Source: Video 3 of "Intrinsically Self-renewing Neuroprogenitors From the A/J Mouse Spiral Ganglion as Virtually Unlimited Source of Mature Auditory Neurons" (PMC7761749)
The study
The authors culture progenitor cells from the spiral ganglion (auditory neurons and glia) of neonatal A/J mice, which they call phoenix cells, differentiate them by withdrawing growth factors, and characterise their growth, markers and responses to stimuli.

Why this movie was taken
It is one of a set testing glutamate, ATP or kainate (100 µM each) on phoenix cells, human fetal sphere-derived cells and mouse explants. Here, phoenix cells differentiated for 7 days on Matrigel were loaded with the calcium dye FLUO-8 and given 100 µM ATP. Single panel: FLUO-8 signal in false colour (apparently blue-purple low, through red and orange, to white high; no colour key given) over a grey image, probably transmitted light. Methods state one picture per second for 3 min; the file has about 370 distinct frames, so its timing is uncertain. Moment of ATP addition and scale not given.

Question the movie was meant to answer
Does the calcium signal in these cells change when ATP is added, and if so in which cells and how?

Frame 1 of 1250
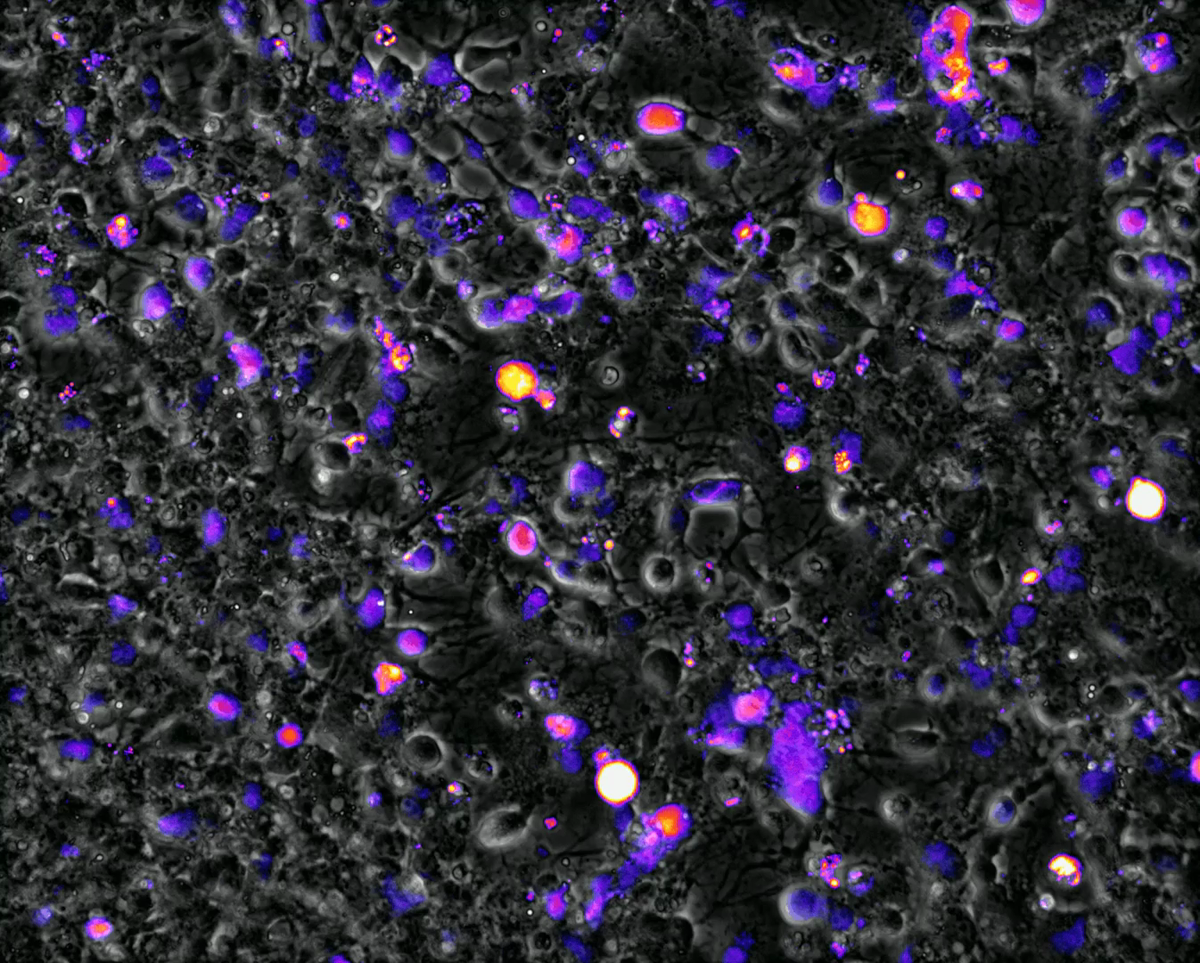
This is a dense, mixed culture grown from spiral ganglion progenitors. After seven days without growth factors, it should contain neuron-like and glia-like cells, which this calcium dye cannot tell apart. Rounded and polygonal cell bodies crowd together, and fine processes cross the flatter, sparser patches between them.

Cells normally hold cytosolic calcium near 100 nM by pumping it out or into the endoplasmic reticulum. In other cochlear neurons and glia, extracellular ATP breaks that balance by two routes: P2X channels admit calcium directly, and P2Y receptors act through Gq and IP3 to release it from the reticulum. FLUO-8 brightens as it binds calcium, so the test is which cells respond, how fast and for how long.

The culture looks mostly at rest, presumably before ATP. Many cell bodies give only a dim FLUO-8 signal, and many others visible in the grey image give none above the display threshold. A few rounded cells are already near or at saturation; they are probably calcium-overloaded, injured cells, though heavy dye loading or simple thickness would look the same. Clustered bright granules probably mark dye trapped in vesicles or fragments of dying cells. One frame of a single-wavelength dye cannot rank calcium between cells, so each cell's later change matters more than its brightness now.

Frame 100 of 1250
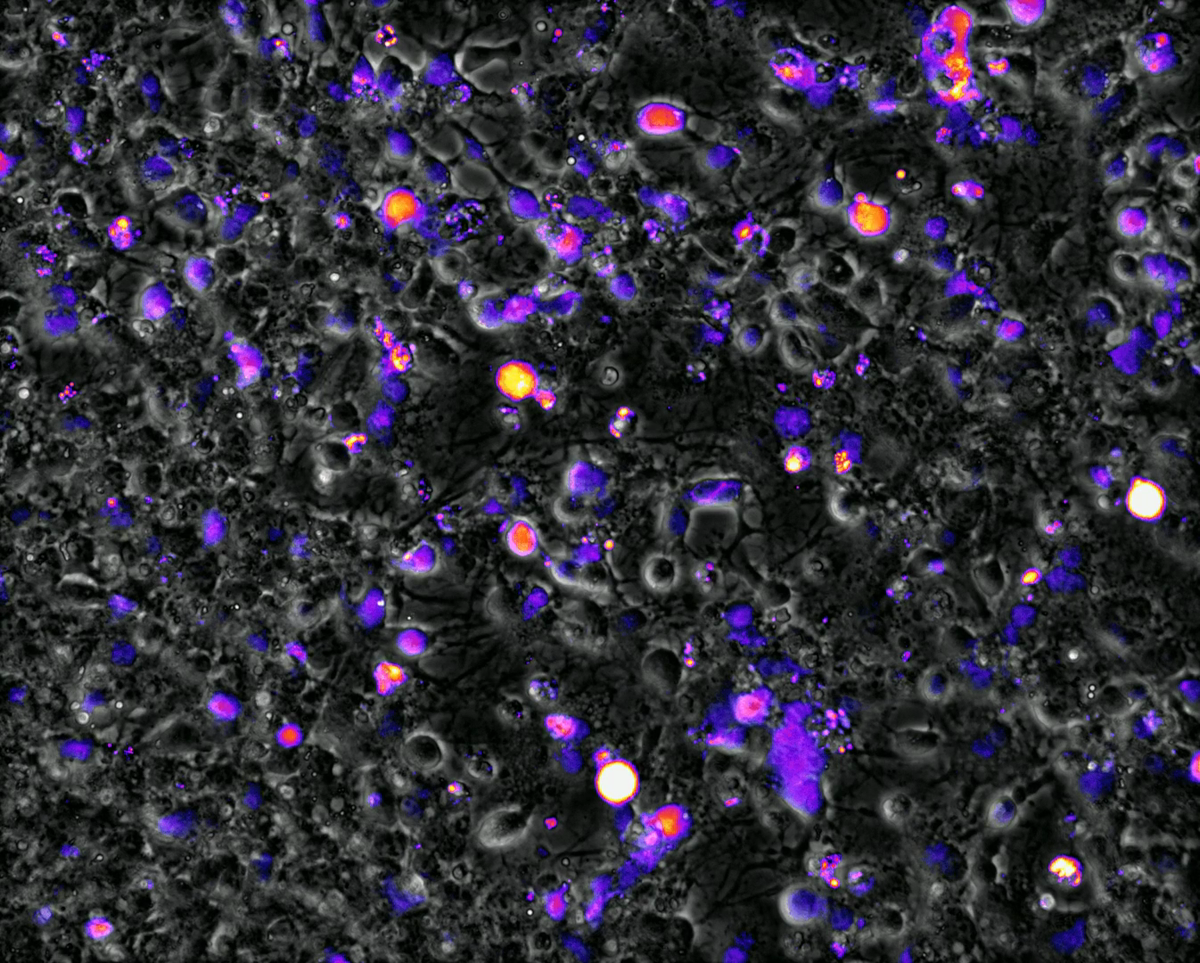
One cell breaks from rest while almost all the others hold a steady FLUO-8 signal, so this looks like spontaneous activity in a single cell rather than a culture-wide answer to ATP. The rounded cell beside the granular cluster in the upper part of the culture starts dim, rises to a modest level, stays near it, then climbs steeply by the end.

A small rise followed by a larger one fits IP3-driven release, in which calcium sensitises IP3 receptors to release more. Bursts of calcium entry, or early loss of calcium control in a stressed cell, would also fit; whether the signal falls back should help separate them. Its neighbours stay flat, so there is no sign of a wave passing through gap junctions or released ATP.

A few others drift only slightly: an oval cell below brightens a little and a diffuse patch dims. Bath ATP should reach many cells nearly together, so it has probably not arrived, though a lone early responder cannot be excluded. The saturated cells have not recovered, consistent with injury or heavy dye loading.

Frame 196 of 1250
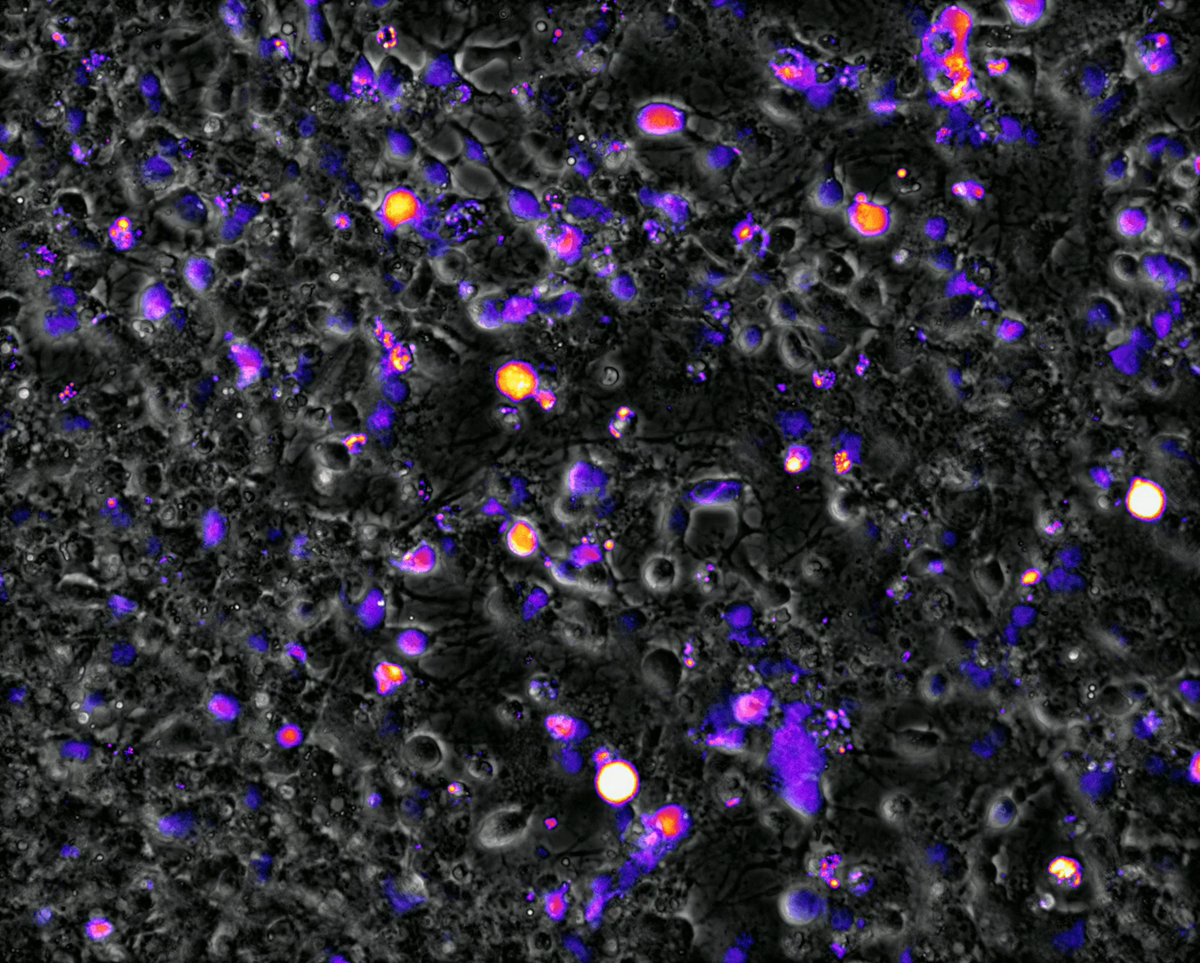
The lone cell beside the granular cluster does not recover: its FLUO-8 signal rises a little further, then stays high. This argues against a brief IP3-driven release, which pumps would normally clear within seconds to tens of seconds, although the uncertain timing limits the inference. Sustained calcium entry or failing calcium clearance now looks more likely.

A second, slower change involves the oval cell lower in the sparse central patch. It brightens gradually, so its earlier small drift was the start of a real rise, and small cells on either side also brighten modestly. Their proximity could reflect shared exposure to a locally released signal, or coupling through gap junctions, but no front passes from one to the next, so independent rises remain possible.

Most other cells hold steady, and a rounded patch to the right of this group ends dimmer. Such scattered changes still look more like background activity than a common response to bath ATP, though slow early responders cannot be excluded.

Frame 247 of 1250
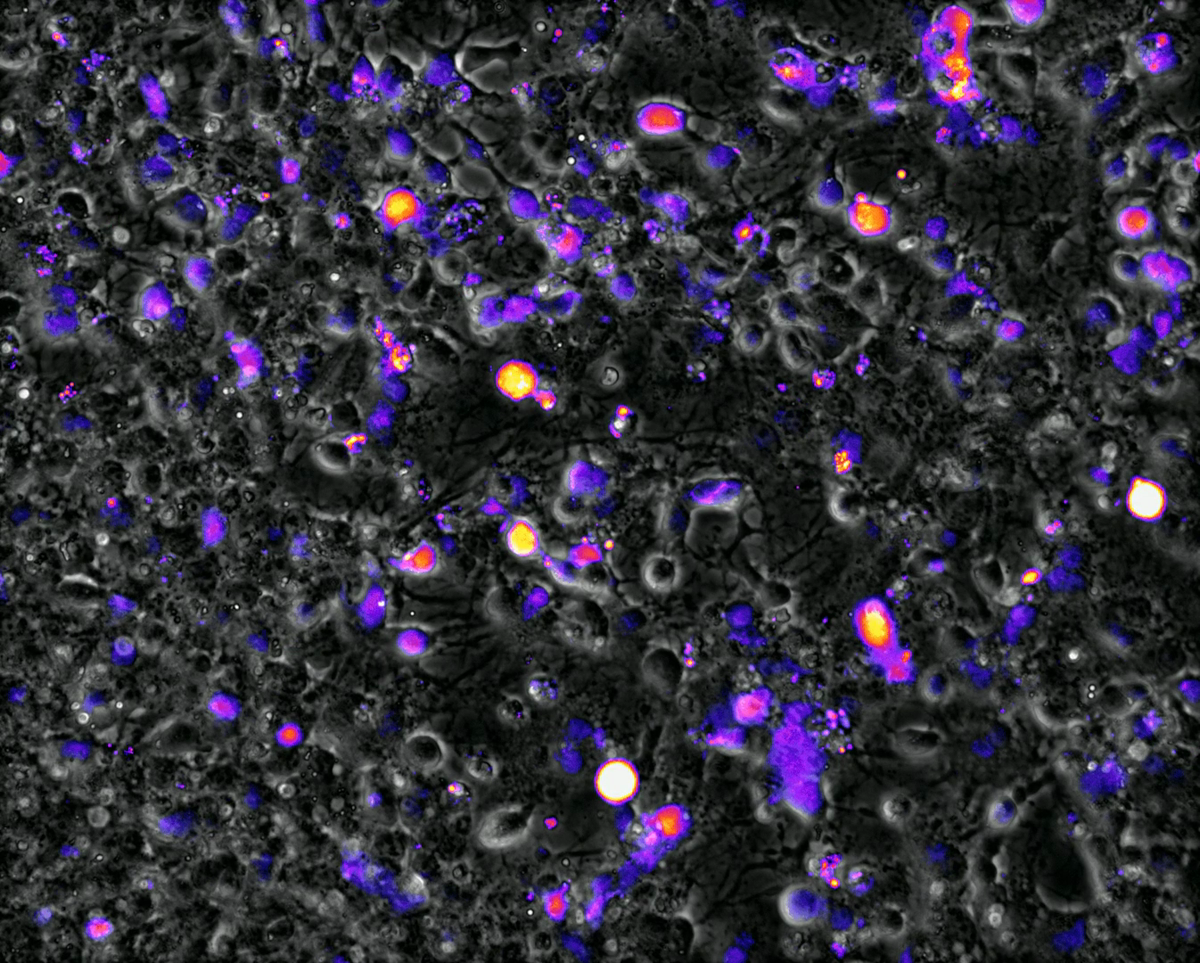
The culture is abruptly disturbed early in this interval, most likely by fluid added with the ATP. Several bright cells and granular clusters vanish together, including the strongly labelled granular cell in the lower right, while an elongated bright cell appears on a patch where no such cell lay. Calcium clearance would dim a cell but leave its body in place, so these were probably loosely attached or dying cells swept away, and the newcomer probably drifted in already loaded; its brightness is not evidence of a response.

The better candidate is a rounded cell near the right margin, which stays in place but jumps in FLUO-8 signal across the disturbance and holds it. P2X entry or P2Y-driven release could do this, as could mechanical stimulation by flow. The oval central cell and the small cells on either side of it brighten again, but they were already climbing, so this cannot be credited to ATP.

Most attached cells remain steady after the disturbance. If ATP has reached them, they lack a strong, rapid response; slow mixing could still delay one.

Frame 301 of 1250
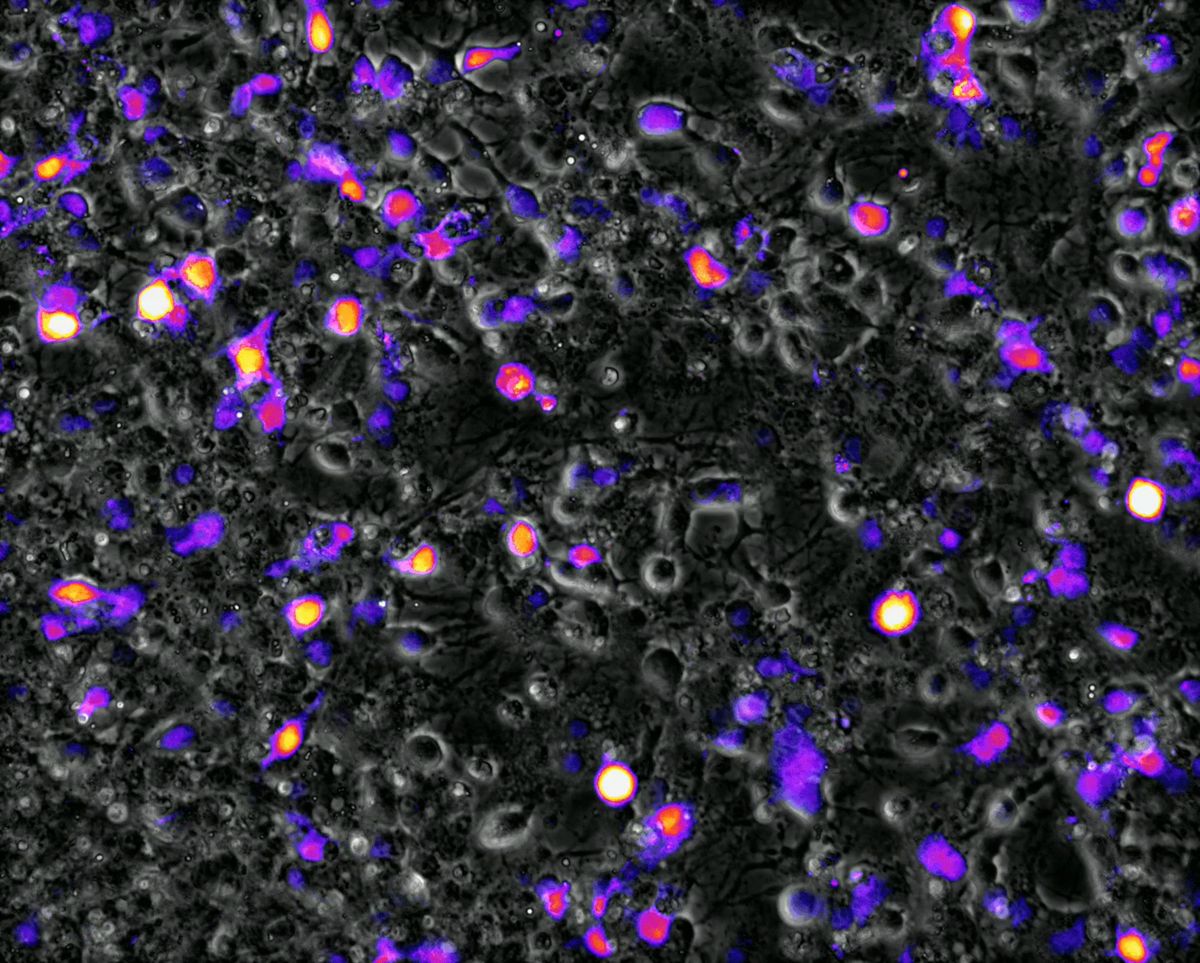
Many cells now raise their calcium, the first culture-wide response that fits ATP arriving. Cells with dim or undetectable FLUO-8 signals brighten in place in scattered positions, most densely on the left, and several show short processes as dye throughout the cell lights up. Because attached cells brighten where they sit, P2X entry or P2Y-driven release is likely, though flow could contribute.

The response comes in two steps: a first set of cells jumps, then a second set follows and a few on the left saturate. The stillness between them is a held image, so their true spacing is unknown. Uneven mixing, differing receptor sensitivity or ATP released by responders could explain the second set; no clear front singles one out.

The first step also takes signal away: at least as many labelled cells and granules dim as brighten, so the labelled area barely grows until the second step. The lone early riser is among them, and the right-margin cell that jumped with the disturbance is already back near its starting level. That cell's rise was transient, but the widespread loss in granules and bright bodies points to washing or a small focus shift as well as calcium clearance. The cell that drifted in rounds up and saturates, so it is a poor witness for ATP.

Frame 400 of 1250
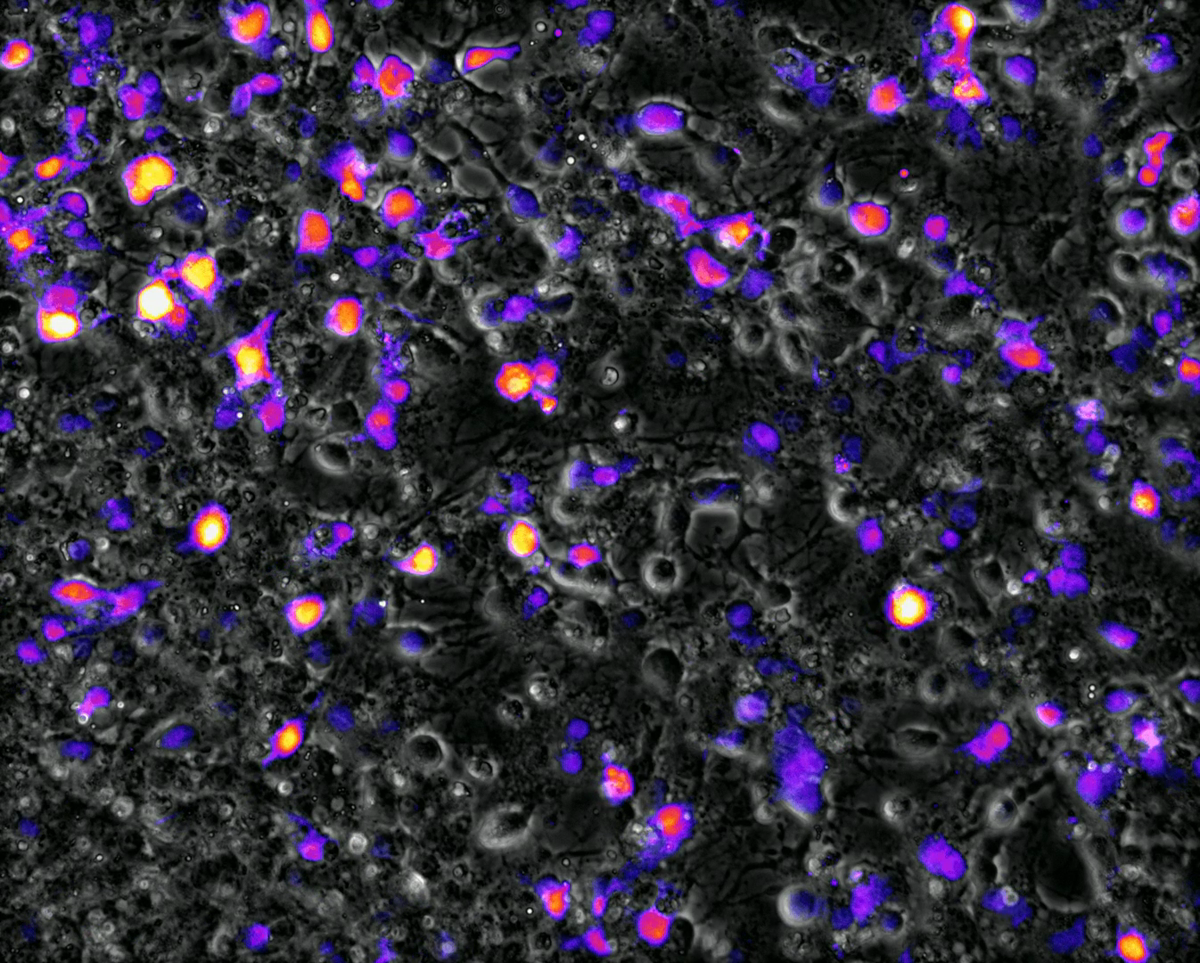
The response to ATP is spreading by recruitment: cells that were dim or undetectable now raise their calcium, while most early responders on the left stay high. On that side, one cell body goes from barely detectable to modest to bright without moving, another follows a similar climb lower down, and a third lights up only at the end. More late cells brighten along the upper part of the culture, and near its centre FLUO-8 fills a cell and the process leading from it.

Staggered onsets fit IP3-driven release, whose delay varies with receptor number and store filling; slow mixing or ATP released by responders remains possible, with no front visible. The lasting elevation suggests continued entry through P2X or store-operated channels. Changes come as abrupt steps between identical frames, so order is safer than rate.

Two saturated round cells dim and appear smaller, and a third dims slightly and shifts. Recovery is possible, but dye leaking from damaged, loosely attached cells, or a focus change, is at least as likely.

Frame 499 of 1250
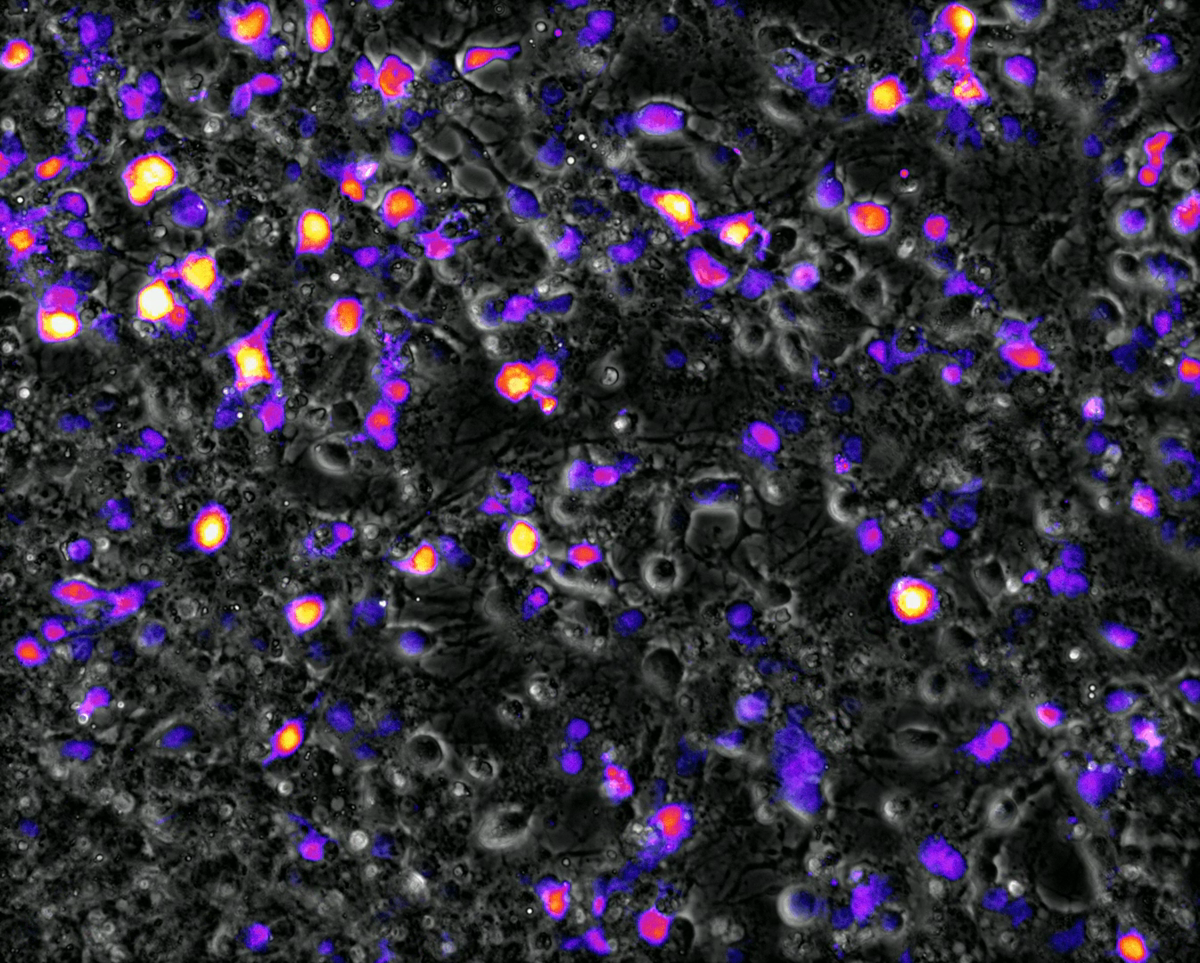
The ATP response is still recruiting cells, while most early responders on the left keep their calcium high. The clearest late responder is the elongated cell in the upper centre: its FLUO-8 signal goes from modest to near saturation throughout the cell body, without movement. A round cell to its right and several dim cells nearby become detectable in the same step, and others on the left and along the top also brighten.

The elongated cell touches a neighbour that was already bright, so gap-junction or ATP-mediated spread is possible. However, another cell just below the pair stays almost flat, so proximity alone does not decide who responds; differing receptor or store sensitivity probably contributes.

The steepest losses should not be read as recovery. The two round cells that were saturated from the start, one near the right margin and one in the lower centre, again lose about a third to half of their signal and shrink to ragged remnants, as expected when dying cells leak dye. The large round cell that drifted in shifts slightly, consistent with loose attachment. A few attached responders dim more gently in place, which could be calcium clearance.

